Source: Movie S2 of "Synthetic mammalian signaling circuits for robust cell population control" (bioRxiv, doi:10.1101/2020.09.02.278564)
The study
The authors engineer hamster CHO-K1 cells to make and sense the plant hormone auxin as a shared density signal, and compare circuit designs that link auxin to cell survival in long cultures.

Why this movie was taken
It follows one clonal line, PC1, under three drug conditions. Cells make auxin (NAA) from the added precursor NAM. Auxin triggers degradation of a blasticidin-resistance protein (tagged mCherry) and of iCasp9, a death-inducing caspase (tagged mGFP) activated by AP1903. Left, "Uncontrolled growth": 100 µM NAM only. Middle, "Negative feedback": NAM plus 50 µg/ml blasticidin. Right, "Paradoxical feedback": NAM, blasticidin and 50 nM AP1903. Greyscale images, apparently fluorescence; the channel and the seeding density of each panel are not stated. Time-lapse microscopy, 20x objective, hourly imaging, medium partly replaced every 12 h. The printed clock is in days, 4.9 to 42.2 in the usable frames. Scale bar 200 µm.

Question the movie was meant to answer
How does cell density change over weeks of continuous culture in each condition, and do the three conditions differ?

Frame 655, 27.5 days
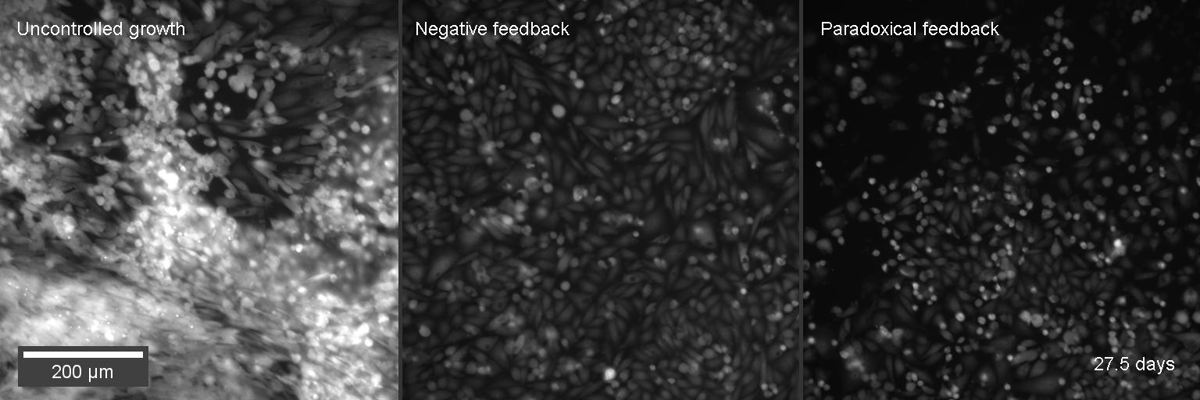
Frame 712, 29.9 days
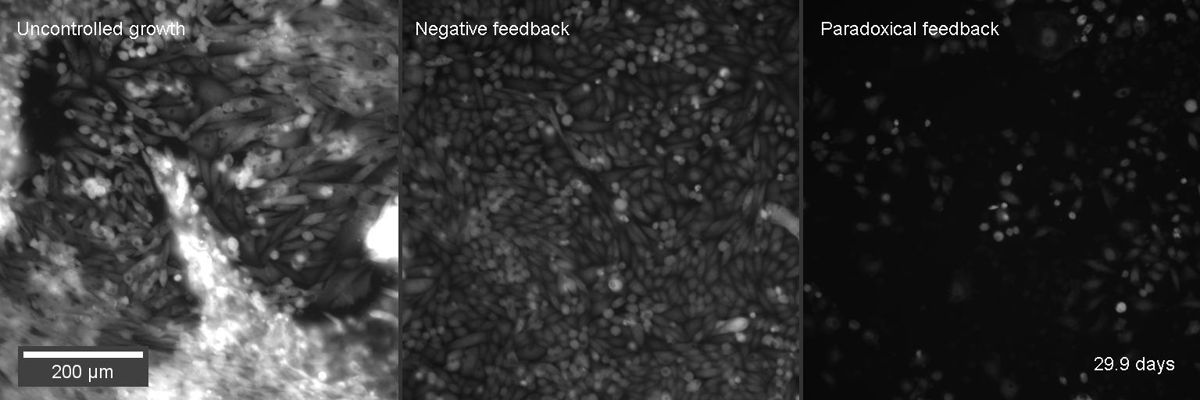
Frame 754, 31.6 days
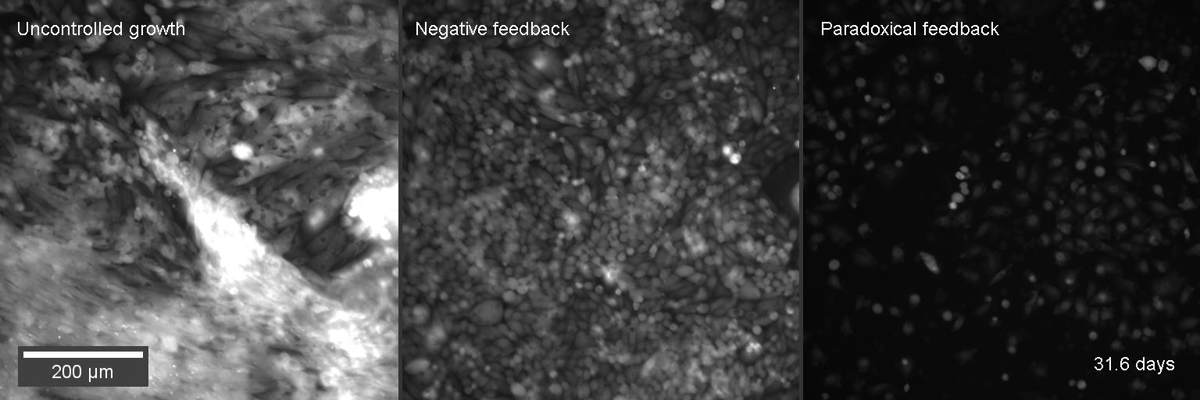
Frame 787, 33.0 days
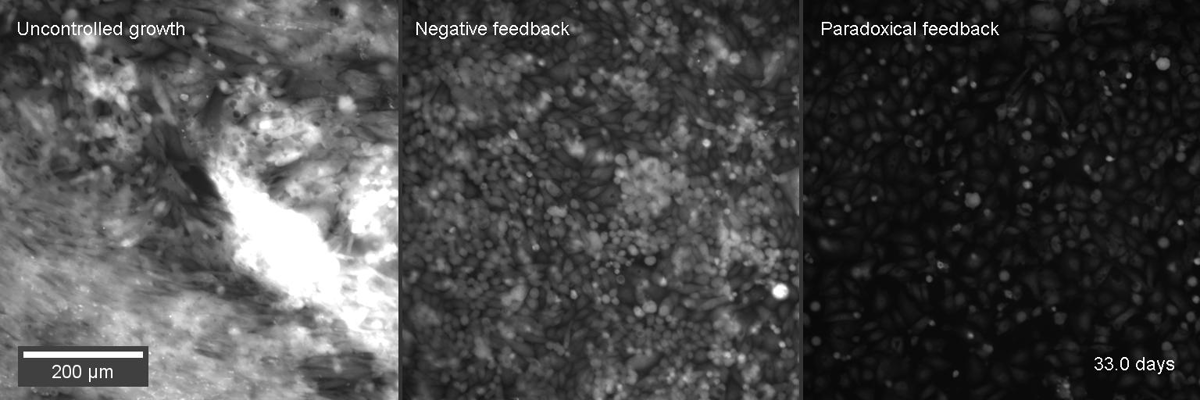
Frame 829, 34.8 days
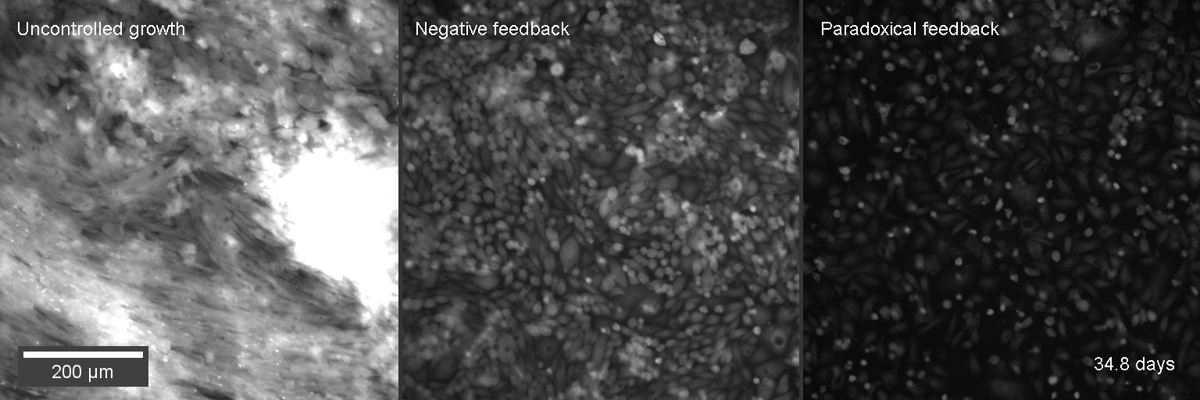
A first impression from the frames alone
Signal per cell seems to diverge: late paradoxical cells are dim while the persistent negative feedback sheet brightens. Seen: paradoxical cells from about 30 d to the end look dimmer than the early islands and the 23-26 d colonies, while the negative feedback sheet looks brighter at 31-40 d than at 25 d. The channel is not stated. Inference: if it reports iCasp9-mGFP, dimming would fit selection for low iCasp9 or auxin-driven degradation. If it reports tagged resistance protein, the brightening sheet would fit resistance that is no longer degraded. If it is a constitutive marker, transgene silencing or thinner cells are possible. Flat cells look dimmer than rounded ones, and piling adds light, so this needs per-cell measurement.

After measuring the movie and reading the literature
Late circuit cells are flatter, barely dimmer
Late cells under the paradoxical circuit look clearly dimmer in the movie, but once rounded and doubled cells are left out, flat cells carry only about 3-12% less light than early flat cells, while the other sheet brightens in a way that crowding can explain.

What could not be tested comes first: the movie does not name its channel, gain per panel is unknown, and after 30 d no single negative-feedback cells can be isolated. Each condition is one position in one culture.

The engineered cells make a death caspase and a drug-resistance protein from one transcript, each tagged and degraded by auxin. The first reader saw paradoxical cells grow dim as the escaped negative-feedback sheet brightened, and asked whether expression had diverged.

The picture is real. The negative-feedback median climbs from 19 at 25 d to 72 at 33.6 d, and segmented paradoxical cells mostly fall from a mean of 20-24 to 13-15 after 30 d. Empty fields stay near grey level 7, so the black level did not move.

Most of it is shape. Before 28 d many isolated paradoxical cells are rounded or doubled; bright-cored cells are 51-84% before 9 d, 58% at 20-25 d and 23-34% after 31 d. With one-peak cells of equal area, late cells carry 16% less light than at 6-9 d, and 1261 of 1825 fall below the early median. Leaving out rounded cells cuts this to 6%, with 961 of 1605 below. A shape index that ignores brightness gives 3-12%. One window, 36-39 d, stays lower by every filter, and sparse cells before 6 d stay brighter, so a small real loss is likely but its cause is untested.

The brightening sheet fits crowding. Flat negative-feedback cells at 22-30 d are only about 10% brighter than early ones (389 and 215 cells against 85). The haze floor triples as the sheet thickens, and the drug-free sheet did likewise at 7-9 d. A per-cell gain after 30 d is neither shown nor excluded. Movie S3 repeats the sheet contrast up to 32 d and then partly loses it; its cells cannot be resolved.

The paper holds better evidence. Figure 6C plots end-point mCherry: all four paradoxical cultures lie below the parental line, and the four negative-feedback cultures at or above it, with weaker auxin response. Figure S5D shows the two tags move together. Both drug-free cultures also fell below parental, which speaks against paradoxical selection as the sole cause. Selection for low iCasp9 by repeated dimerizer is known (PMC8748834), as is loss of expression in long CHO culture (PMC4722726).

What is left is a weak hint, from one position, that thinned late cells do not regain earlier brightness (2409 against 2986). I would not pursue it without cytometry over time.

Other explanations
(a) Selection by AP1903 for low expression, about 10%. For: 4 of 4 P cultures in Fig 6C are below parental basal mCherry, one about fourfold. Against: 2 of 2 drug-free cultures are below parental too; the residue here is 3-12%. (b) Auxin-driven degradation, possible for the early fall (about 25% as contributor). For: P and U lose light as the dish fills (P 4463 to 3106; U 4399 [3867-5575] to 3128 [2740-3745]). Against: N does not (2943 to 2783); early cells are also more rounded. (c) N escapees no longer degrade the tagged protein (about 20% as contributor). For: 4 of 4 N cultures in Fig 6C have response about 1.3-1.75 against 3.95; flat N cells are about 10% up. Against: about 10% is far short of the threefold sheet rise, and U brightens likewise. (d) Transgene silencing, about 10%; fits the drug-free fall. (e) Gain changed per panel: untestable; black level constant. Contributor percentages overlap.

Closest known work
Nearest: the source's Fig 6C and S5D (opened), end-point expression of these cultures, same direction; what is left is only a weak time course in one position. PMC8748834 (passages read): repeated dimerizer rounds lower iCasp9-mCherry and give resistance; pulsed drug, no auxin link. PMC4722726 (passages read): CHO lines with an EEF1A1 promoter lose expression in long culture under selection; no death gene. PMC7844226 (passages read): silencing of integrated multi-gene circuits over a month, HEK293T.

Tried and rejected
Area matching alone was insufficient: it let in doublets and rounded cells and gave a false 45% drop from 20-25 d. Detection thresholds 2.5, 4 and 6 change the size of the loss (about 21-25% at 2.5, 6-15% at 6), because thresholds drop dim cells. A single-peak rule still passes some doublets. A check returned nothing. N layers cannot be separated after 30 d. Black-level change checked, not found. No journal version found in PMC.

